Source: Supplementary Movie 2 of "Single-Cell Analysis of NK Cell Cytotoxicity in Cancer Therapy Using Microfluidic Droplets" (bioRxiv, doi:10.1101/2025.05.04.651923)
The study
The authors enclose human natural killer (NK) cells with K562 cancer cells in droplets of medium in oil, trap the droplets on a chip, and film them to compare differently conditioned NK cells one by one.

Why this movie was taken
It sets the four NK cell types side by side, one droplet per panel. Top left, pbNK: NK cells freshly isolated from blood. Top right, pbNK-asc: the same kept three days in ascites fluid from ovarian cancer patients. Bottom left, exNK: NK cells expanded for three weeks with irradiated K562 cells carrying membrane-bound IL-21, plus IL-2. Bottom right, exNK-asc: expanded cells then kept three days in ascites. Transmitted light is overlaid with fluorescence; the orange is presumably the red fluorescent protein (NucLight Red/mKate2) of the K562 targets. No label is described for NK cells, which are smaller (about 6 µm against 20 µm). The printed clock runs from 00:00 to 09:56 h:min; the methods give one image every 15 min. Scale bar 50 µm.

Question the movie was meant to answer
How do NK cells of each type behave towards the K562 cells in their droplet, and what becomes of those targets over about 10 h?

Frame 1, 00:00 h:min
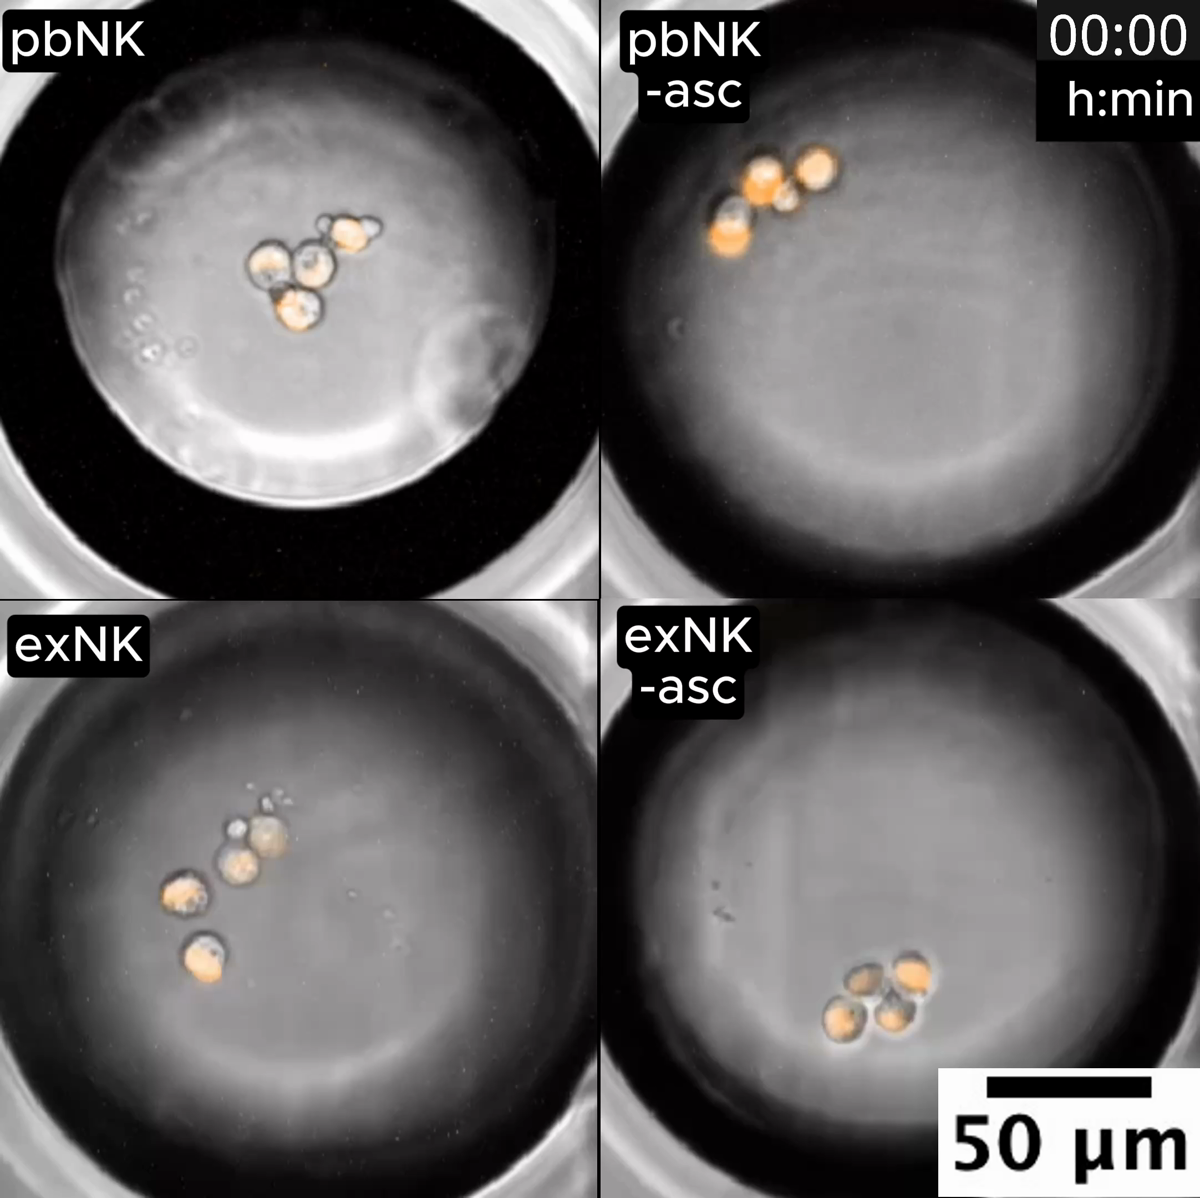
Each droplet is a sealed encounter between one or a few NK cells and a handful of K562 leukaemia cells, so any kill must come from the lymphocytes trapped inside. K562 cells carry almost no HLA class I, so they barely engage inhibitory receptors, and they display ligands for NKG2D and NKp30. In other work, an NK cell that contacts such a target forms a synapse, moves its lytic granules to it and releases perforin and granzymes, or engages death receptors more slowly. It may then detach and kill again. The experiment asks how IL-21/IL-2 expansion and ascites, which is often immunosuppressive, alter that sequence.

At the start most targets are intact: round, smooth-edged and 13 to 15 µm across. NucLight Red is a nuclear protein in other cell lines (PMC10162523), and here the reporter fills an off-centre part of many cells and leaves a clear rim, as a nucleus would. It should fade or spread if the nucleus and membrane fail.

Contact already seems to exist. One pbNK target is smaller and angular, flanked by two clear bodies that could be blebs of a dying cell or NK cells; a dark body presses on a second. A small bright sphere sits on the paired exNK targets, and a small body lies between pbNK-asc targets. The exNK-asc cluster holds three bright targets and a fourth whose reporter is already dim. Touching alone does not show a lytic synapse.

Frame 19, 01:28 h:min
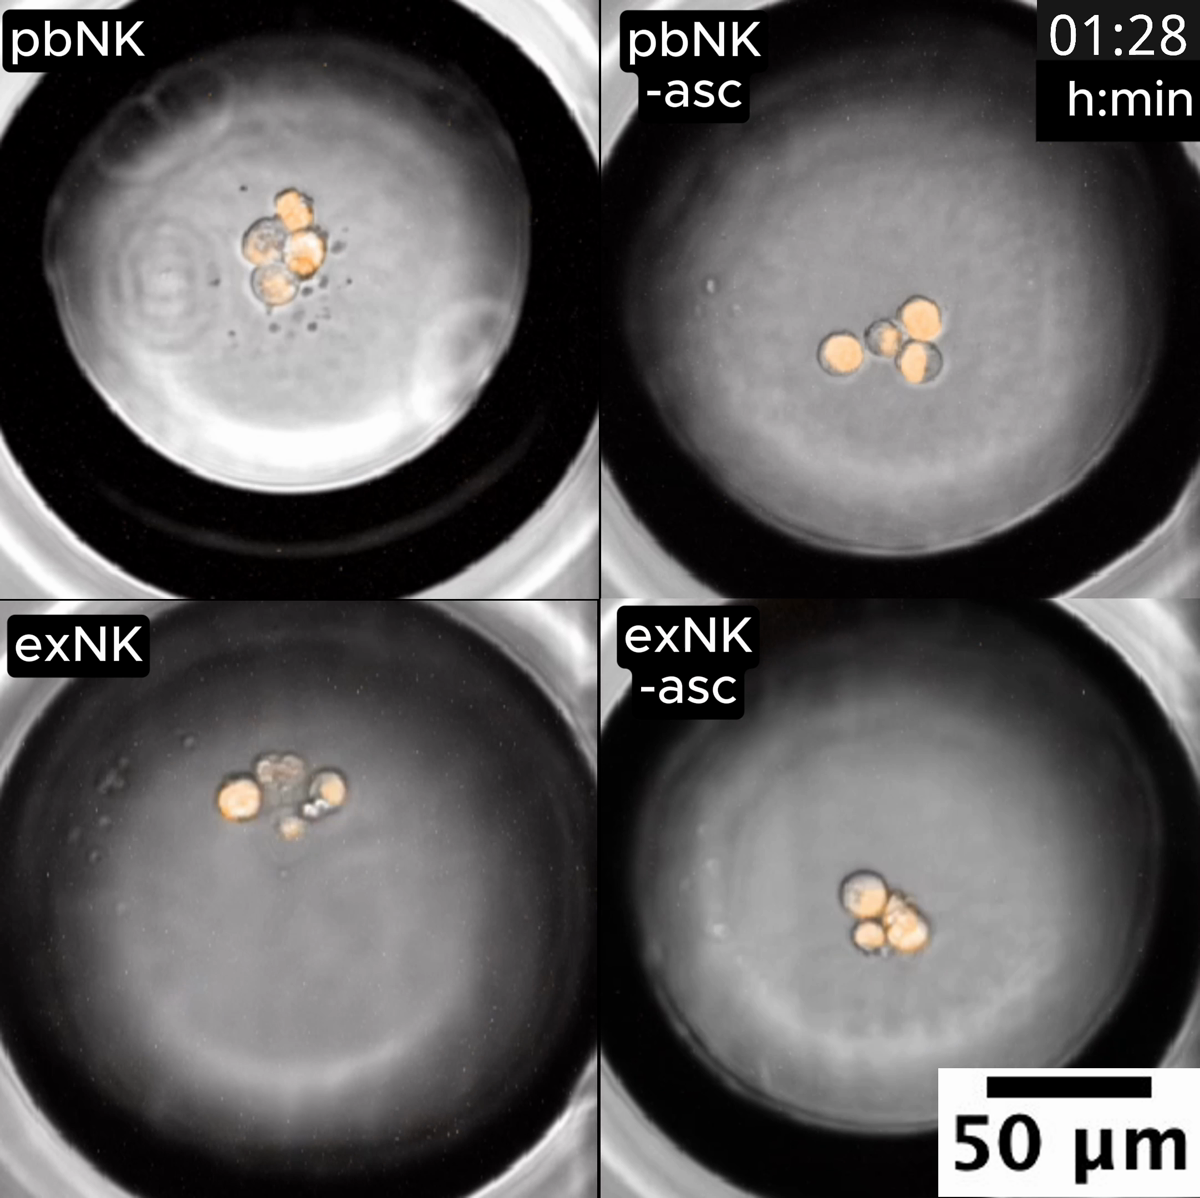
Killing starts within the first 15 min in both the expanded and the fresh NK droplets. With exNK, one target is a blebbing heap by 00:14 and another is fading; by 01:04 one is a granular, swollen ghost with less than half the reporter of its intact neighbour. By 01:28 two of four targets are lost: the ghost, and a bright remnant about 8 µm wide. A third stays round with refractile, NK-sized bodies pressed against it, and the fourth is intact. Loss of reporter and outline suggests membrane failure, and this speed fits perforin/granzyme release better than slower death-receptor signalling, although no granules are visible.

The angular pbNK target becomes lobed and sheds small vesicles by 00:14, keeping its reporter, which resembles apoptotic blebbing. From 00:14 the dark-rimmed body, about 8 µm wide and so probably an NK cell, lies over the edge of a second target that stays round. The loose particles now around the cluster are at least partly debris that lay along the droplet rim at the start.

With exNK-asc, the already dim target shrinks at 01:04 and is broken into pieces by about 01:15, while three bright targets stay whole.

In pbNK-asc a reporter-free sphere about 5 µm wide, probably the NK cell, is visible among the targets from 00:29. It touches them without visible death. The smallest cell, about 10 µm, is dim from the outset.

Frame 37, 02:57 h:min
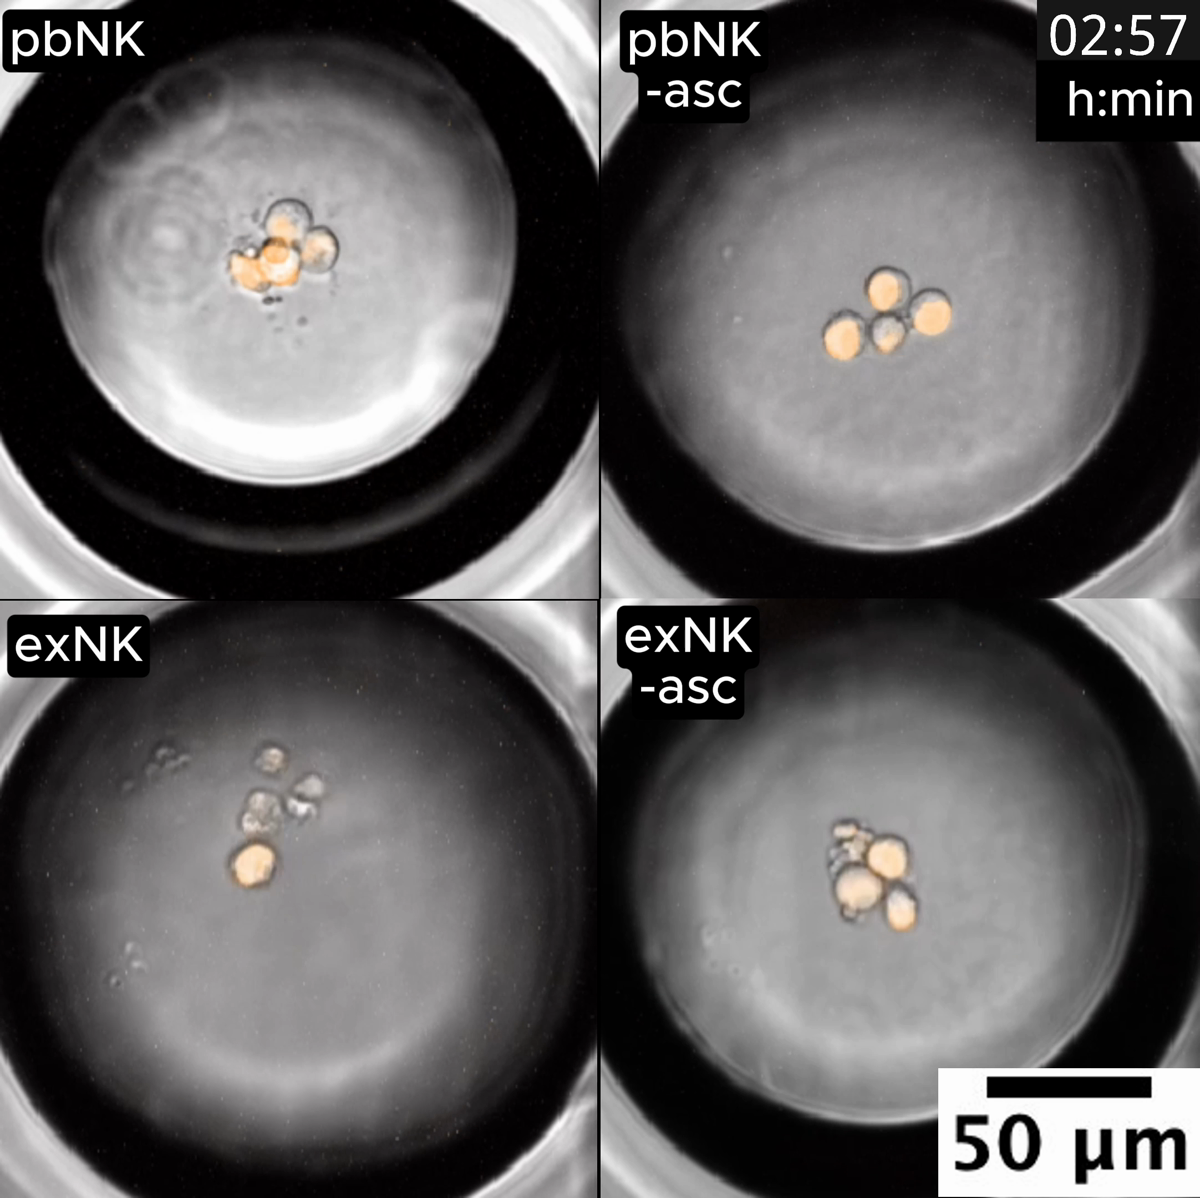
With exNK, killing now reaches a third target, and the loss is abrupt. The K562 cell beside the refractile bodies, probably NK cells, stays round and reporter-positive until 02:13. By 02:27 no such cell remains, only small, pale bodies with about half its reporter density. About an hour of contact followed by collapse within one imaging interval suggests that a late lytic hit or delayed apoptosis ended in membrane failure. One reporter-rich target survives, touching the older ghost.

With exNK-asc, small bodies spread around the cluster and briefly form an elongated chain. Some may be crawling NK cells, but some carry reporter, so fragments of the dim target that broke up earlier are probably mixed in. Three sizeable targets keep reporter, implying partial killing.

In pbNK the lobed first target stays bright and small, apoptosis without rupture. The second looks lumpy mainly because the NK-sized body still lies over it, or perhaps inside it; where the two can be told apart the target's own outline is round. More than 2.5 h of contact has not visibly killed it.

The pbNK-asc targets regroup repeatedly but remain smooth. Their reporter is off-centre in different directions in neighbouring cells, which fits eccentric nuclei rather than leakage or a simple shift between channels. The separate 5 µm sphere stays among them.

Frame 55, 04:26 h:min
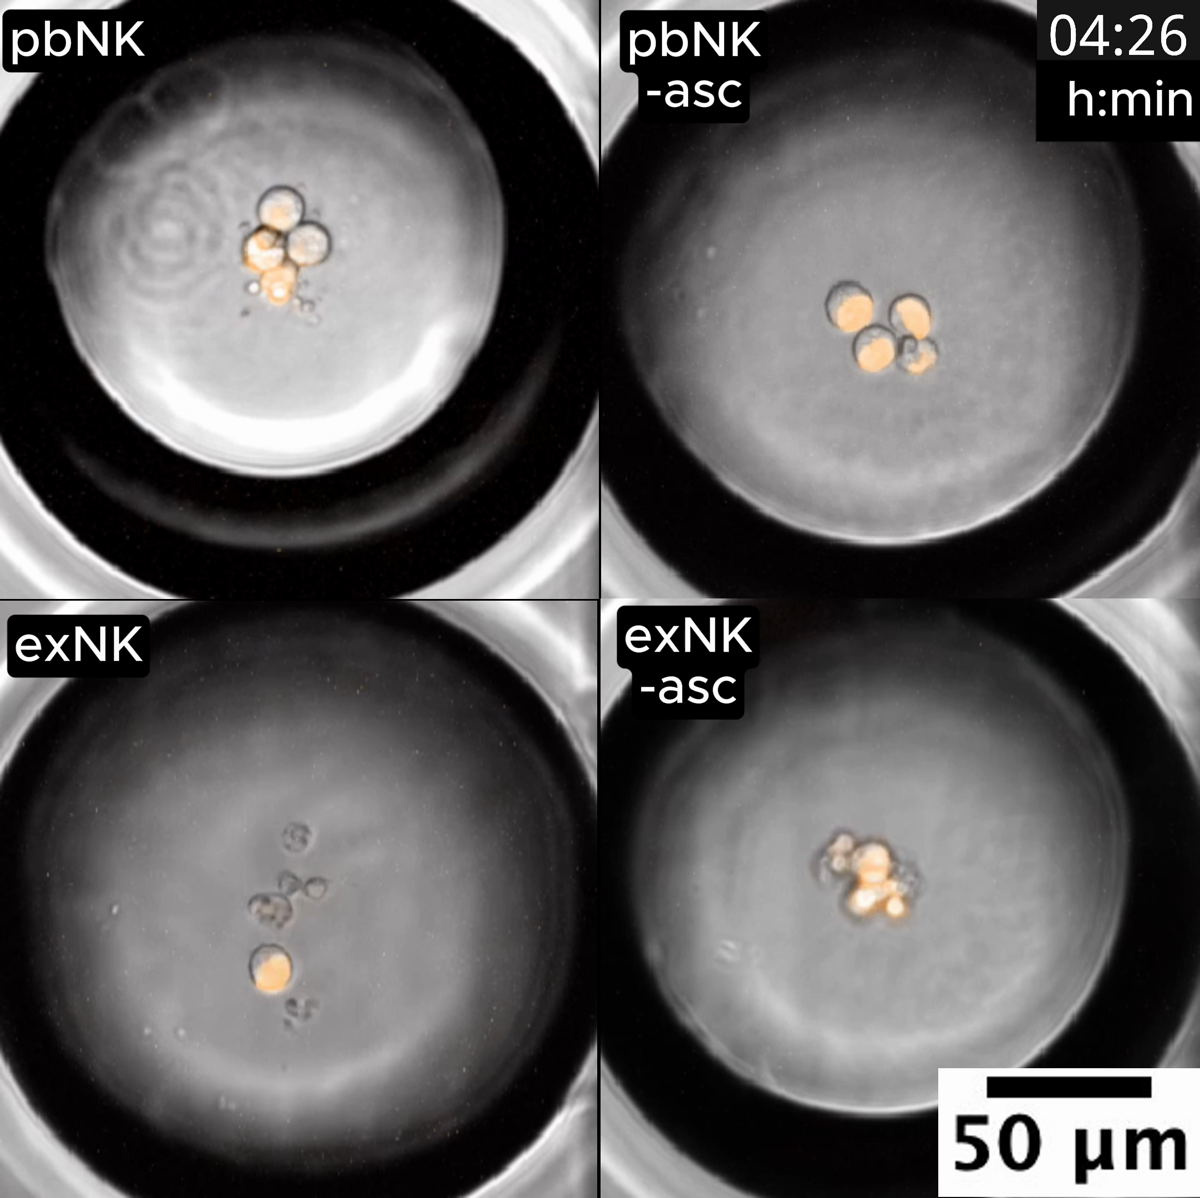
Ascites-treated expanded NK cells now appear to take a second target. With exNK-asc, the smallest of the three bright targets, rounded until about 03:30, draws out at 03:41 and by 04:11 is a clump of small reporter-bright fragments. Break-up with retained reporter suggests apoptosis, through granzymes or death receptors, before membrane rupture. At 04:11 two larger bodies are still separate from it, one with a clear reporter-free rim; by 04:26 overlap and focus blur the count.

With exNK, killing has paused. The last target leaves the ghost by 03:12 and stays round and reporter-positive with no clear partner, even when ghosts and debris lie closer at 04:26. Lack of a stable contact probably spares it, though NK exhaustion or death is possible.

The pbNK droplet holds three different fates: two targets remain smooth, the first victim shrinks into a bright, granular remnant amid vesicles, and a third target stays round with the dark-rimmed NK-sized body still on it. Its patchy look comes from that overlap. Contact lasting four hours without collapse suggests a synapse that is not lytic, or a very slow kill.

With pbNK-asc, all four reporter-positive cells persist. The 5 µm sphere sits between them at 03:26 to 03:41 and against the smallest one at 04:26, so that bump is probably the NK cell.

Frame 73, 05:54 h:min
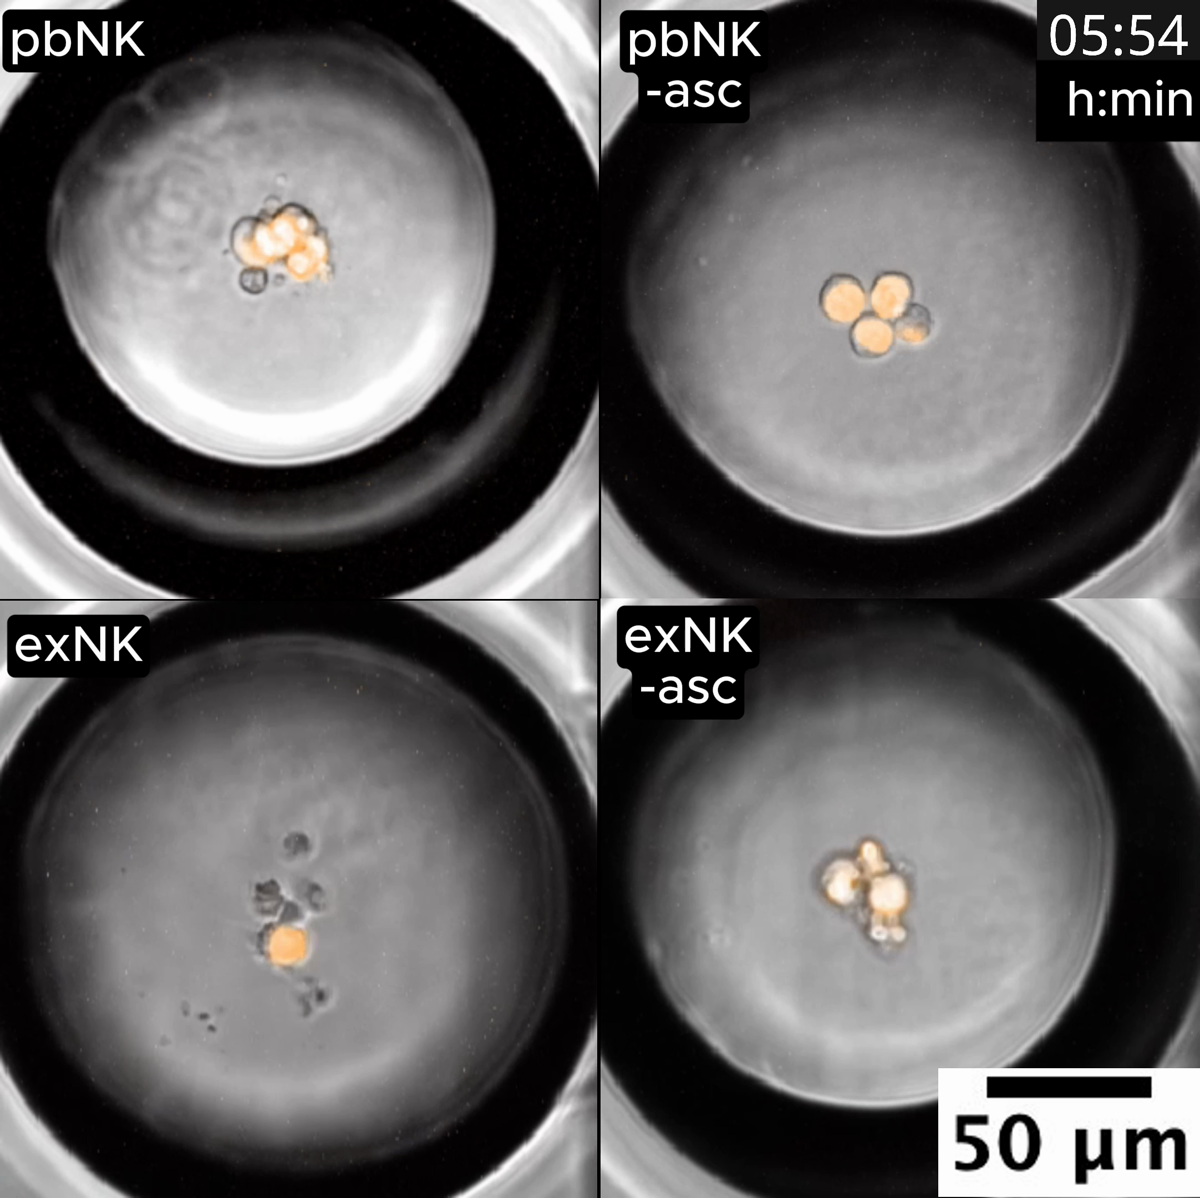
The fresh pbNK lymphocyte appears to let go of its target after more than five hours. Until 05:39 the dark-rimmed body lies on the third K562 cell; at 05:54 a reporter-free, dark sphere about 8 µm wide sits outside the cluster, next to a smooth target. Its size and texture, and the absence of the ring from the cluster afterwards, make it probably the same cell. A body that held its own shape for so long is better explained as an NK cell than as a bleb. The target it left had not ruptured. The cluster compacts at the same time, so its lumpy, bright look may be overlap and does not establish new deaths.

With exNK, the last target is back against the ghosts and small bodies and looks pinched at 05:39, yet it keeps its reporter. A smooth, reporter-free sphere of about 6 µm, a likely NK cell, now lies between it and the ghost. Renewed contact has not visibly ruptured it.

With exNK-asc, two sizeable rounded bodies stand out among bright fragments at 05:54. Killing there remains incomplete.

The three larger pbNK-asc targets remain smooth. The smallest is as dim and patchy as it was in the first hour, so its look gives no sign of progressive damage.

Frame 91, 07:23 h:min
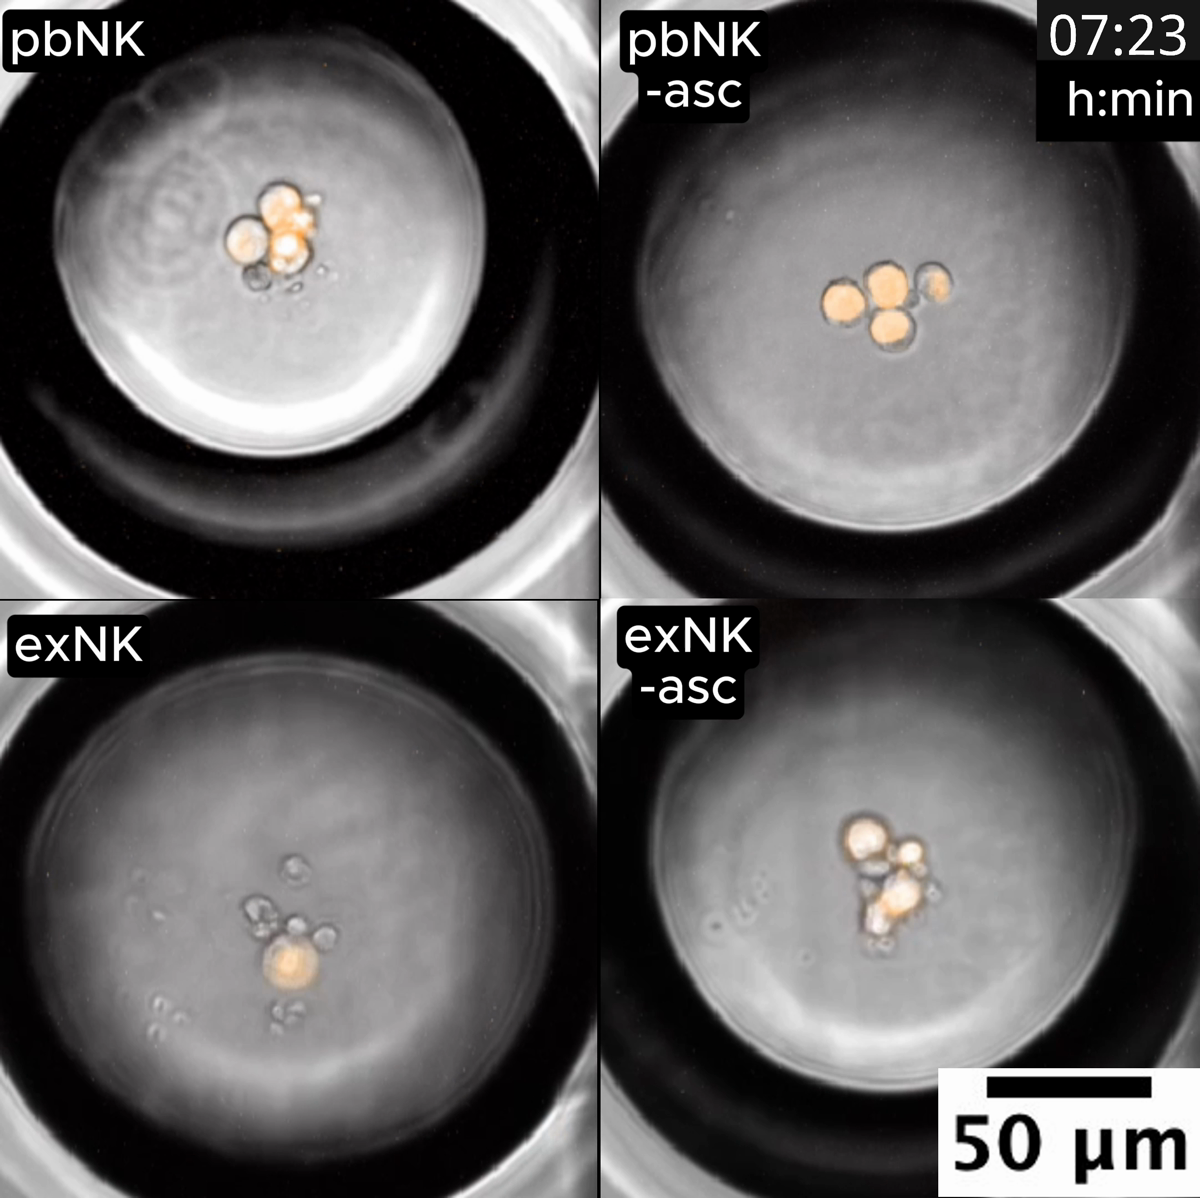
The last exNK target now seems to be failing. By 07:23 the small bodies around it are in sharp focus, yet the target has lost the dark, refractile edge it had while intact. Its reporter no longer ends sharply: a bright core sits in a weaker halo about 16 µm across. This fits a leaking nucleus and a weakened membrane after about 1.5 h against the smooth NK-sized sphere, although a target lying at another depth could look similar, and focus drifts during this interval.

The fresh pbNK cells have not spread damage visibly. By 07:13 three rounded, reporter-positive K562 bodies can be counted around the bright, granular remnant of the first victim. The detached dark sphere rests against a smooth target for more than an hour without rupturing it.

With exNK-asc, one target pulls free of the fragments by 06:53, round and reporter-filled, then touches them again without collapsing. The other large target is pulled into an oval at 06:53 but stays bright and unbroken, so pressure from neighbours or overlap explains it as well as early apoptosis. Pale vesicles collect beside it.

Three pbNK-asc targets remain smooth. The smallest still holds reporter in a side patch, as before.

